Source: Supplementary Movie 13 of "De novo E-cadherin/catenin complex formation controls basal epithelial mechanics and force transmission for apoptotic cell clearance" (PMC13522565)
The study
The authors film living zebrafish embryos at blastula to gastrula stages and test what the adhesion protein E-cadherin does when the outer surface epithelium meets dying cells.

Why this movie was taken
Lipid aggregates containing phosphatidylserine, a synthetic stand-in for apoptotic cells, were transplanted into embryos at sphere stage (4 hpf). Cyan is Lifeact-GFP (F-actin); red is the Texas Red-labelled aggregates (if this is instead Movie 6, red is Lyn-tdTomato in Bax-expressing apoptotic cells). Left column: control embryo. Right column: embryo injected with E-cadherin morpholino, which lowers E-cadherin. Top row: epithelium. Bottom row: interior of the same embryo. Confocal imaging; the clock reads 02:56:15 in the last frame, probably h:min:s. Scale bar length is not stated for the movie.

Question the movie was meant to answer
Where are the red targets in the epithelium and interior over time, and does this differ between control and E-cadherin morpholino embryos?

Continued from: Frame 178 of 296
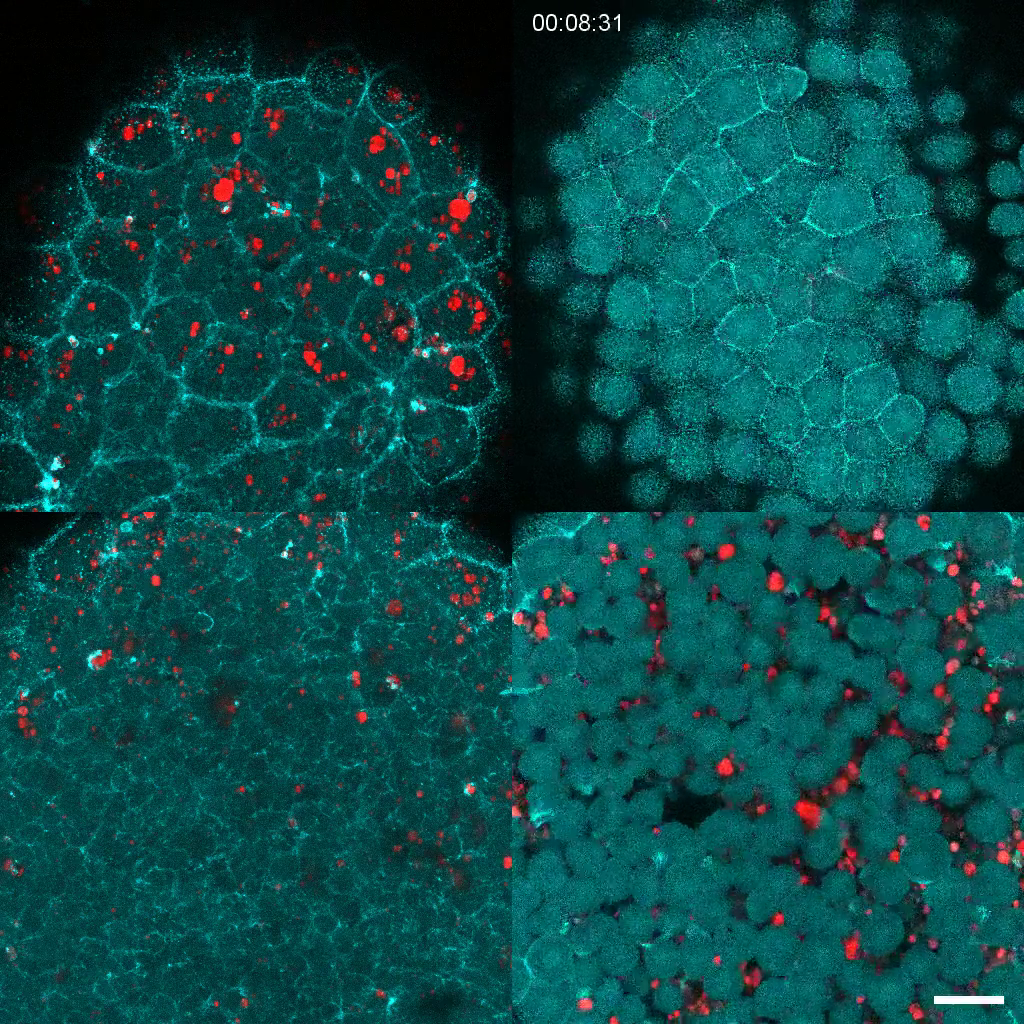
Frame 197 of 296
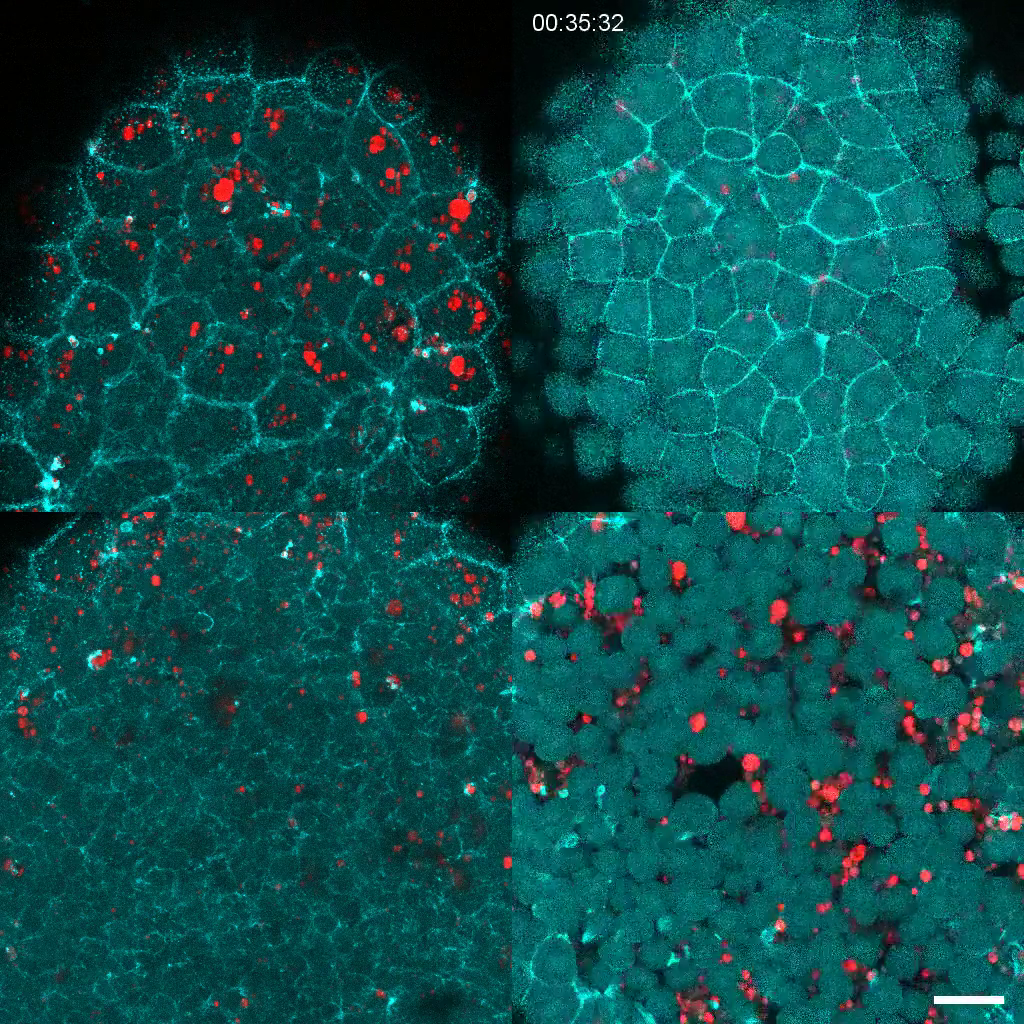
The morphant EVL forms a connected, dividing sheet, yet it takes on few targets while most remain among the deep cells. From 17 minutes, F-actin outlines continuous polygonal borders, with bright vertices by 35 minutes. Between about 24 and 27 minutes one EVL cell splits into two rounded daughters with no gap in the sheet around them. Residual E-cadherin or other adhesion proteins probably hold it together; in the zebrafish EVL, EpCAM and E-cadherin are partly redundant for cell-cell adhesion (PMC2700972). This weakens the first note's reading of patchy borders as lost adhesion. Borders dim at intermediate times and then return, probably with changing focus.

Only a few small, mostly faint targets reach the EVL plane, many of them along junctions, whereas the control already carried several times this load by 21 minutes. That fits impaired uptake, but delayed delivery or a shallower section could also explain it.

Among deep cells, the largest clump breaks up between about 13 and 17 minutes, and its pieces stay in the gaps. Cell rearrangement could disperse them without engulfment. F-actin patches come and go, mainly near the edges of this section; most central targets remain bare, suggesting weak or infrequent actin responses there. The control remains held.

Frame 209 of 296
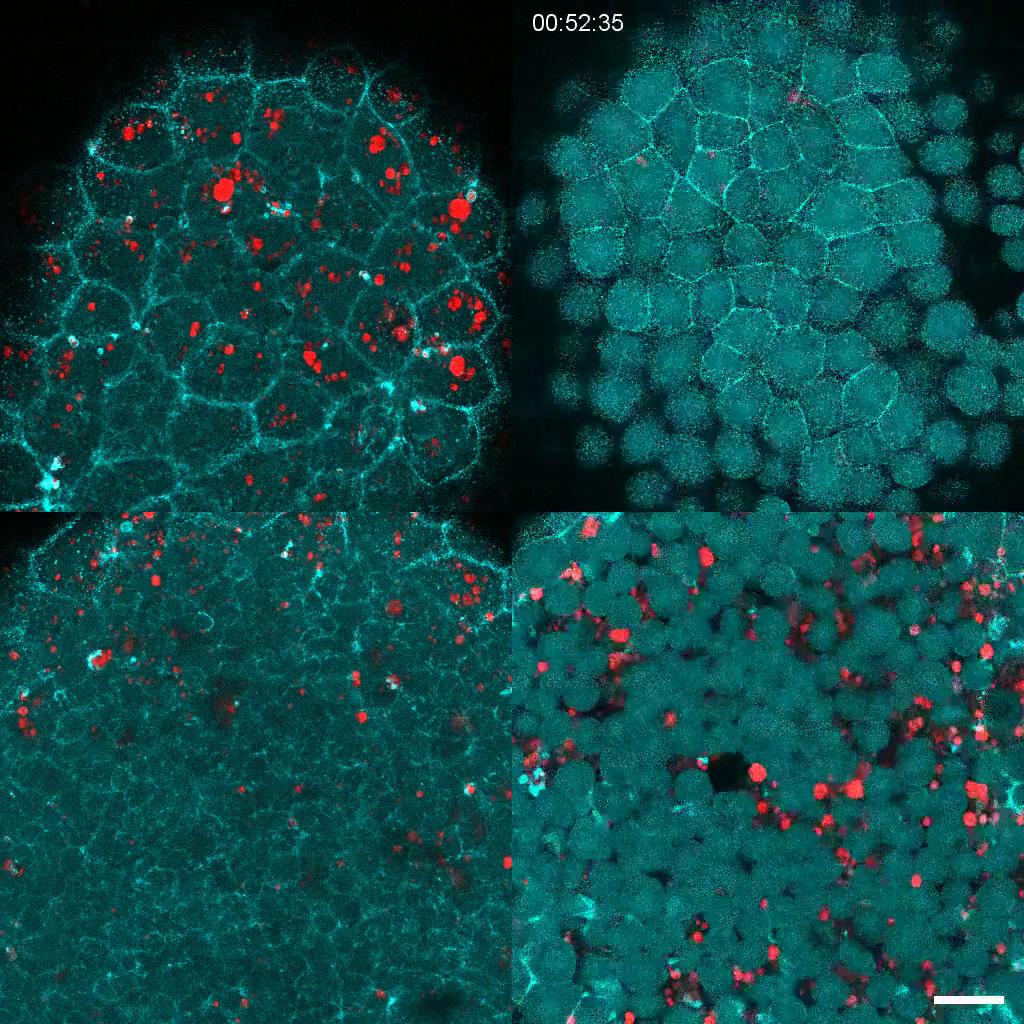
The morphant's deep cells keep most of their targets between them, and the spaces holding them do not close. Lifeact-poor space takes up about 11-13% of the middle of the section throughout these 17 minutes, and the central cell-free gap fluctuates in size without closing. The large target beside that gap stays put while F-actin patches sit next to it through most of 43 to 51 minutes. The neighbouring cells can therefore sustain actin beside a target without enclosing or moving it. Other F-actin patches still form mainly toward the edges of this section, so depletion has not abolished actin assembly there.

Another EVL cell divides, pinching at about 43 minutes into two rounded daughters, so the depleted sheet still carries out cytokinesis. It shows only a few faint targets even when its borders are sharp, near 44 to 47 minutes, again fitting impaired uptake or delivery. Its outer borders then fade into separate, speckled discs, probably bulging EVL apices cut above their junctions, although real loosening is possible. The rounded cells in the first note may likewise have been EVL apices. Such a shallow section could miss internalised targets. The control remains held.

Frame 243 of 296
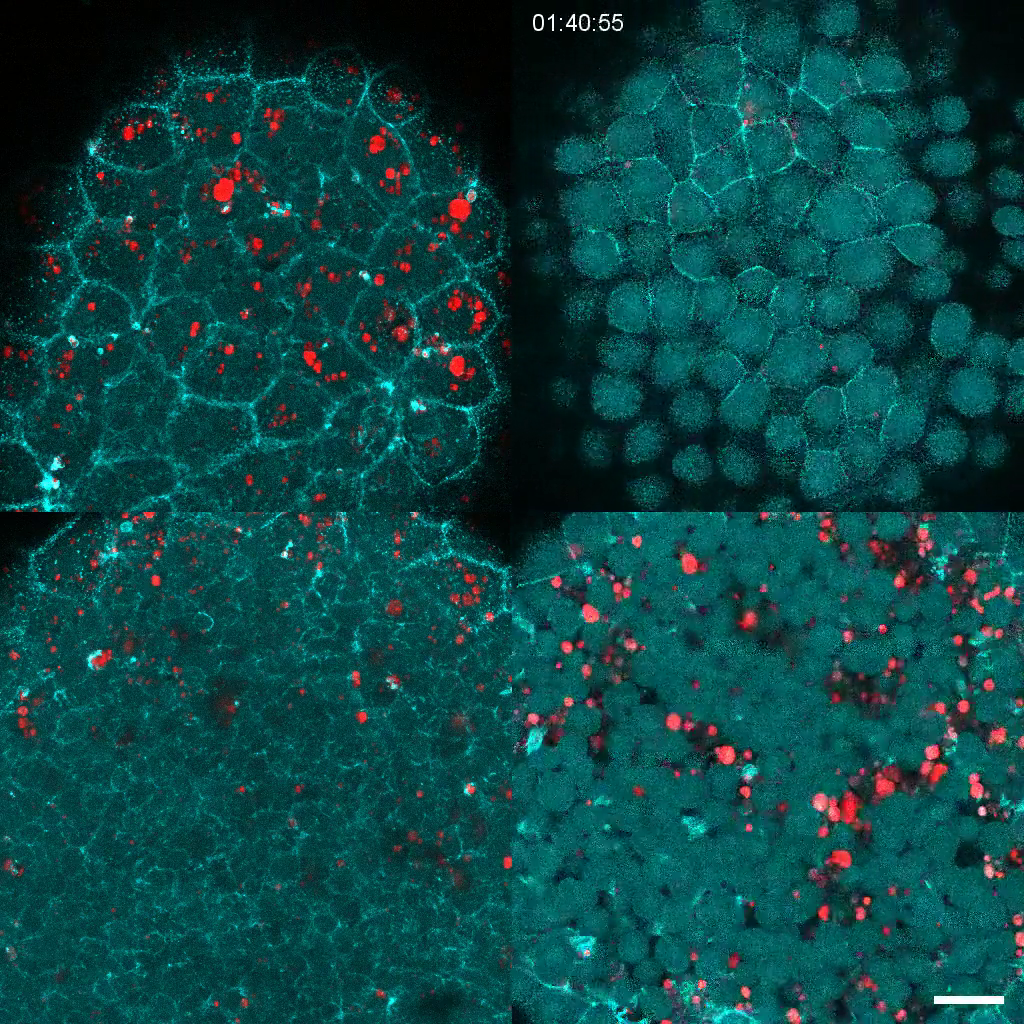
The morphant's deep cells begin to close ranks but keep their targets, so tighter packing alone does not clear them. Lifeact-poor space in the middle of the section falls from about 12% to 9%. The central cell-free gap persists until about 01:22, then closes within ten minutes as cells and targets fill its place. Targets spread through irregular gaps at 53 minutes become mostly compact, rounded bodies by 01:40, probably squeezed together or merging as the cells pack, although some may be inside cells. They thin out in parts of the centre but gather into chains and large clumps elsewhere, and their total area does not fall, so this is redistribution rather than removal. F-actin patches remain concentrated near the edges, with a few beside deeper targets by 01:40, while most targets stay bare.

The EVL shows a continuous polygonal network at about 01:15 and again at 01:27, yet carries only a few small targets. Its borders fade into discs between those times and again by 01:40, supporting a focal explanation over loosening. The persistent deficit strengthens the case for impaired uptake or delivery, though a shallow section could still hide internalised targets. The control remains held.

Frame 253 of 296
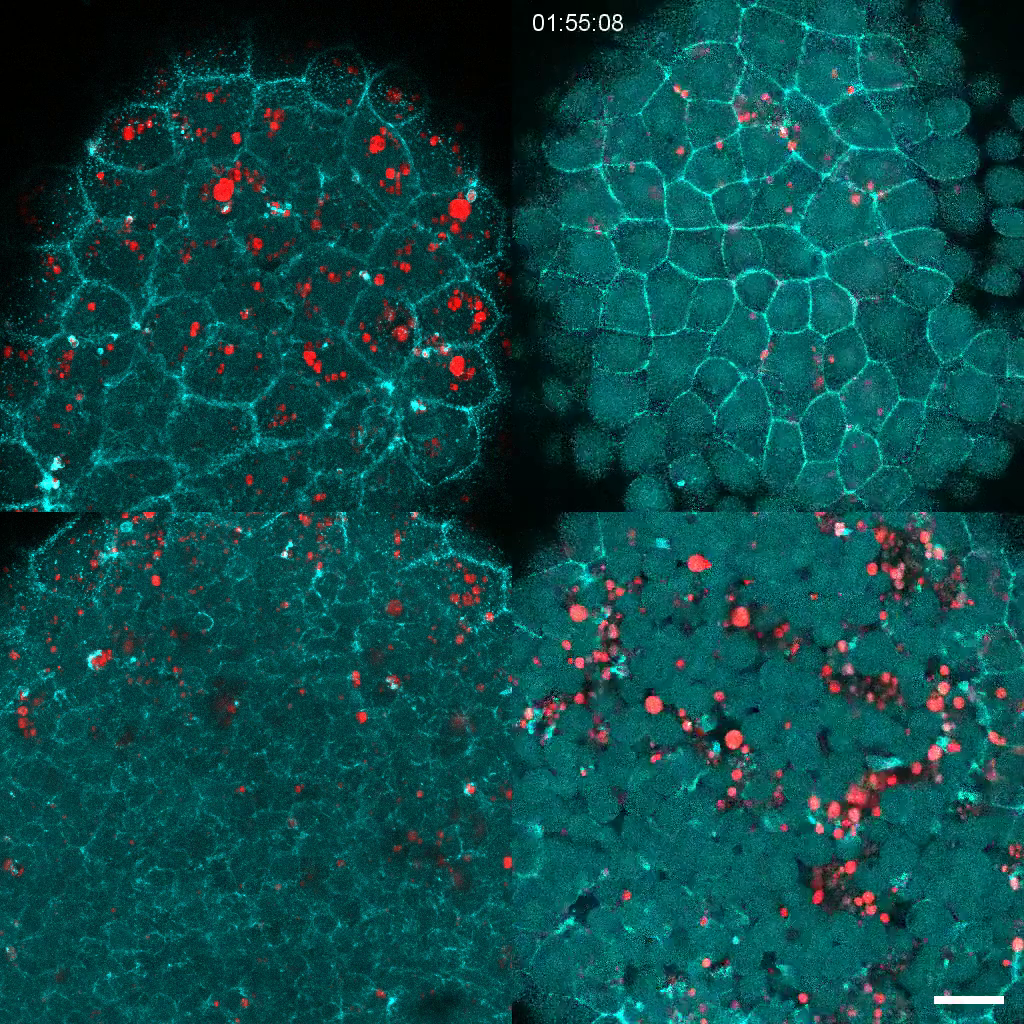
The morphant EVL is engaging a small number of targets, while most still lie in chains between deep cells. The sheet's F-actin network is continuous from 01:43 through 01:55, supporting the view that the earlier discs were apices cut above intact junctions. Small targets appear within it by 01:44, become faint by 01:52 and are clearer at 01:55, when several cluster along a junction with bright F-actin beside one. This is probably limited uptake or attachment. Because target visibility rises and falls along with the deeper parts of the cells, the shallow section did hide some of them, but the load stays well below the control's even with sharp borders.

Among deep cells, some F-actin responses last. A strip beside the central target chain forms by 01:44 and is still there at 01:54, while a partial cap on the target at the chain's end comes and goes. Neither empties the chain, and other patches flicker along the target groups. E-cadherin depletion therefore leaves cells able to sustain actin beside targets, but this does not produce visible clearance here. The control remains held.

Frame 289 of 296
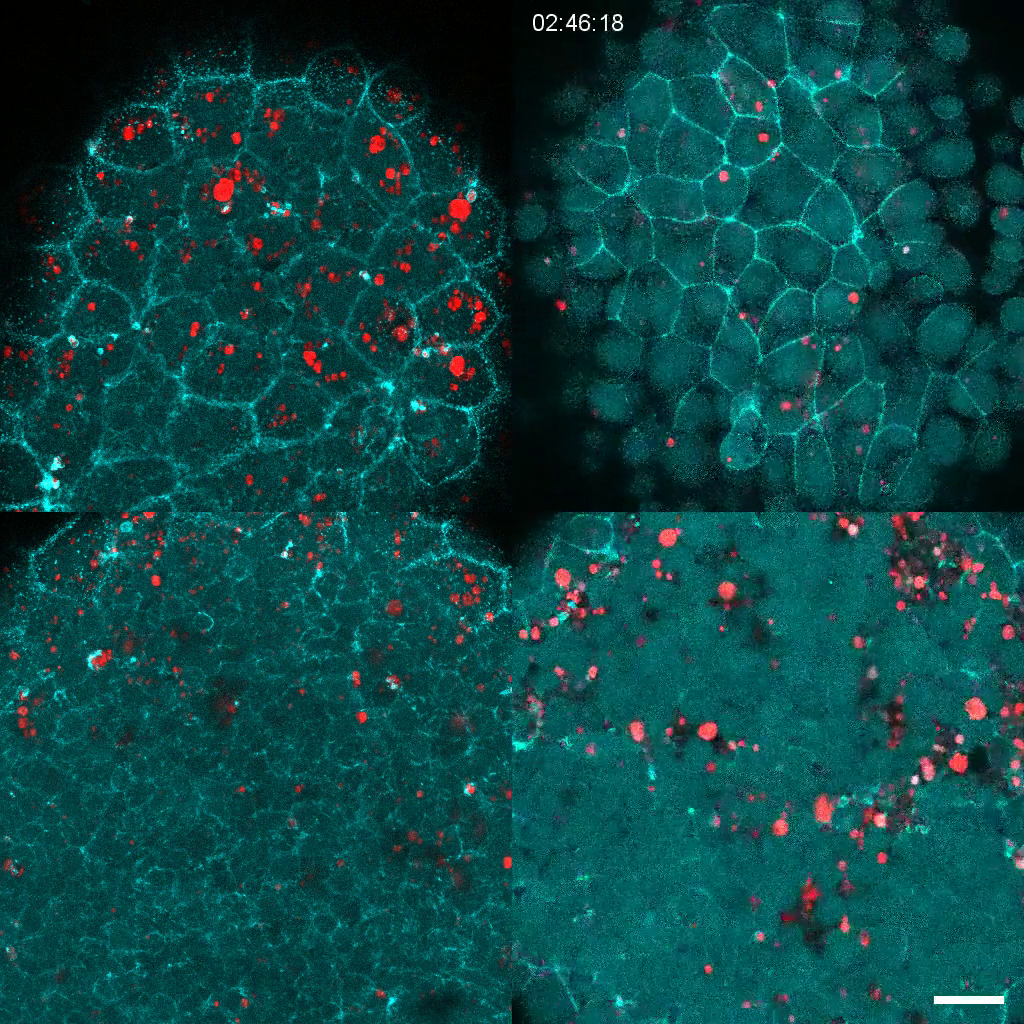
The morphant EVL is gaining targets slowly, while the deep layer still holds most of those in view. From about 02:16 a few distinct, rounder targets appear in the sheet, several at or beside junctions, and at 02:29 to 02:32 some carry bright F-actin. This suggests limited late uptake or targets held between cells. The load stays well below the control's final one.

Among deep cells, Lifeact-poor space shrinks from about 8% to 3% of the middle of the section and targets thin out, with the centre and far half nearly empty by 02:46. This late loss looks more like clearance than the earlier reshuffling, but cell outlines vanish there too, so the section may have moved relative to the tissue. A few deep targets gain F-actin caps at 02:25 to 02:32, yet several large ones persist for all 51 minutes, mostly bare, so engulfment is still inefficient.

One marginal EVL cell, holding a small target throughout, strengthens its cortical F-actin at one end from about 02:07 and around its whole outline by 02:28. Its outline then narrows, and by 02:46 it appears as a rounded lobe below a bright, narrow region. Cortical contraction is likely, perhaps before division or extrusion; neither is confirmed. The control remains held.

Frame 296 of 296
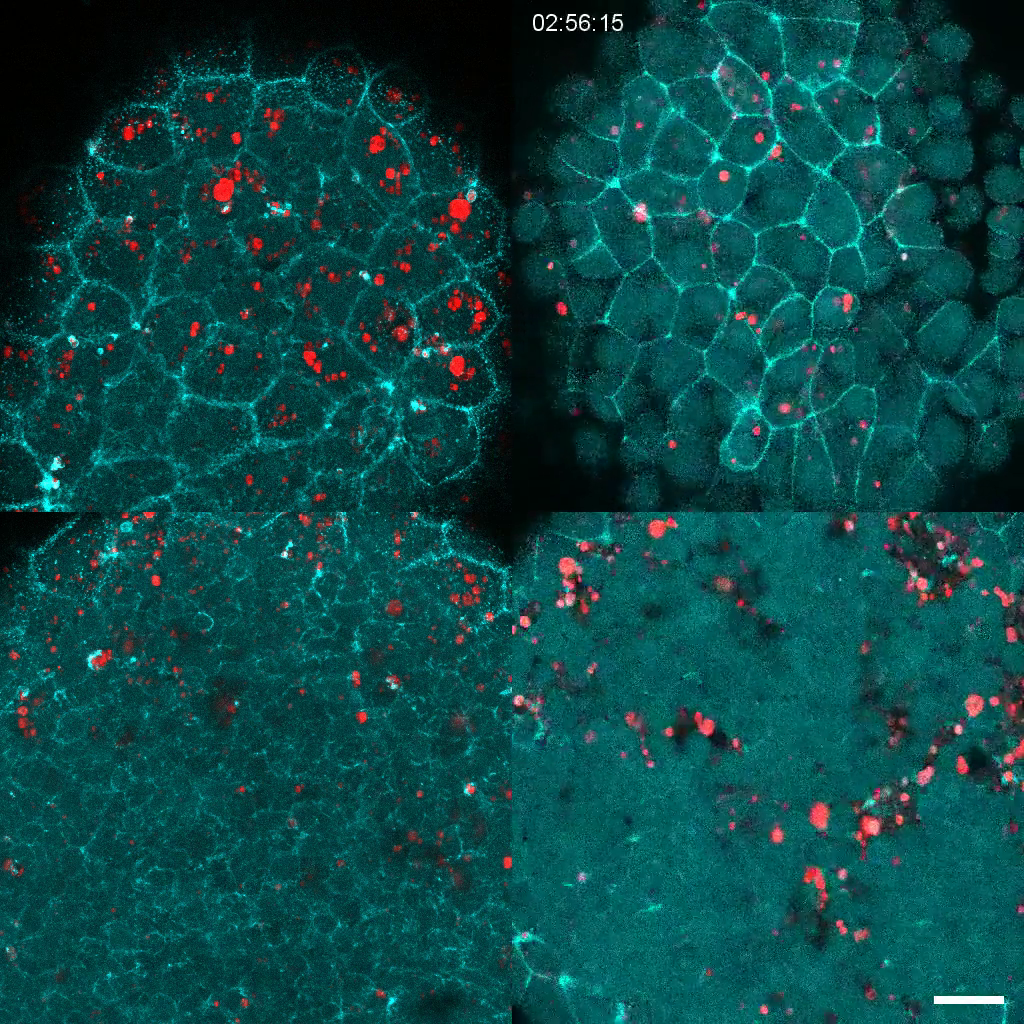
The morphant ends with most visible targets still between its deep cells and only a light load in the EVL. The large targets and chains hold their places for these ten minutes. Many border dark spaces that lack the diffuse Lifeact signal of cytoplasm, so they probably remain outside cells, although large vacuoles could look similar. Brief F-actin streaks at 02:52 are mostly gone by 02:55, without visible removal of targets.

The EVL's borders and targets dim and return together, so the few extra targets at the end, including one with F-actin at a junction, may reflect focus rather than new uptake. The lobed marginal EVL cell keeps its bright F-actin neck, and a second, larger target appears within its outline from 02:52, by uptake or a change of focus; it neither divides nor extrudes.

By the same clock time, the control's EVL section holds about 3.6 times the target area of the morphant's and its deep section less than half. This fits E-cadherin promoting epithelial clearance, but one embryo of each kind, with differing starting loads and section depths, cannot separate failed engulfment from poor delivery.

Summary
In zebrafish embryos, EVL cells can clear dying cells by recognising phosphatidylserine and engulfing them with F-actin-driven cups. Here the targets are solid and round, as phosphatidylserine aggregates should be; a sister film with the same layout shows membrane-outlined, cell-like targets instead. In the control, most begin among deep cells, many beside bright F-actin. Within 17 minutes the largest target in the EVL gains a full F-actin coat and then leaves the plane, and others are coated and bare by turns. EVL target area grows about 13-fold by 01:27 and then holds level to 03:00, while the deep section loses about 80%. An EVL cell that divides at about 01:31 leaves targets in both daughters, good evidence of internalisation. Between 02:18 and 02:24 a target-loaded EVL cell closes to a point inside an F-actin ring, probably by extrusion or strong apical constriction.

The morphant's recording plays only after the control's. Its deep cells pack together over three hours, but targets shift into chains and clumps; F-actin may persist beside some without clearing them, and most stay bare. Its EVL keeps connected borders and at least two of its cells divide, yet it gains only a light load, mainly after 01:44. Residual E-cadherin or other adhesion proteins such as EpCAM, partly redundant with E-cadherin in the EVL (PMC2700972), probably keep the sheet connected.

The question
Partly answered. In the control, targets are mostly interior at first (frame 1), more common in the EVL by 28 minutes (frame 43), and largely epithelial at the end (the held control in frame 178). In the morphant, they are almost all interior at 8.5 minutes (frame 178), still mainly interior at 01:40 (frame 243), and at 02:56 remain in deep clumps with modest EVL numbers (frame 296). At the end the control's EVL section holds about 3.6 times the morphant's target area, and its deep section less than half. The distributions therefore differ as expected if E-cadherin promotes epithelial clearance. One embryo of each kind, unequal starting loads and different section depths prevent a firm conclusion, and failed engulfment cannot be separated from poor delivery.

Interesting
1. The morphant EVL has continuous F-actin borders and divides, yet carries few targets. Uptake or delivery may need more E-cadherin than sheet continuity does. Moderate confidence, because focus affects visible load. Test with graded knockdown, morpholino-resistant E-cadherin rescue and full-depth counts of pH-sensitive targets.

2. In the morphant, Lifeact-poor space among deep cells shrinks from about 14% to 3% of the section's middle, yet the large targets persist beside the spaces that remain. Packing alone may not push targets to the EVL; E-cadherin-dependent grip might be needed to move them. Low to moderate confidence; vacuoles or depth could mimic this. Test with extracellular dextran, a membrane marker and EVL-only versus deep-cell-only E-cadherin depletion.

3. A control EVL cell loaded with targets closes within about six minutes inside an F-actin ring, and its neighbours meet as a rosette. Heavy load, or failure to digest it, might trigger loss of the cell from the sheet. Low confidence, as it is one event and heavily loaded neighbours stay. Test by imaging myosin and a death reporter in full-depth stacks, and comparing embryos without targets.

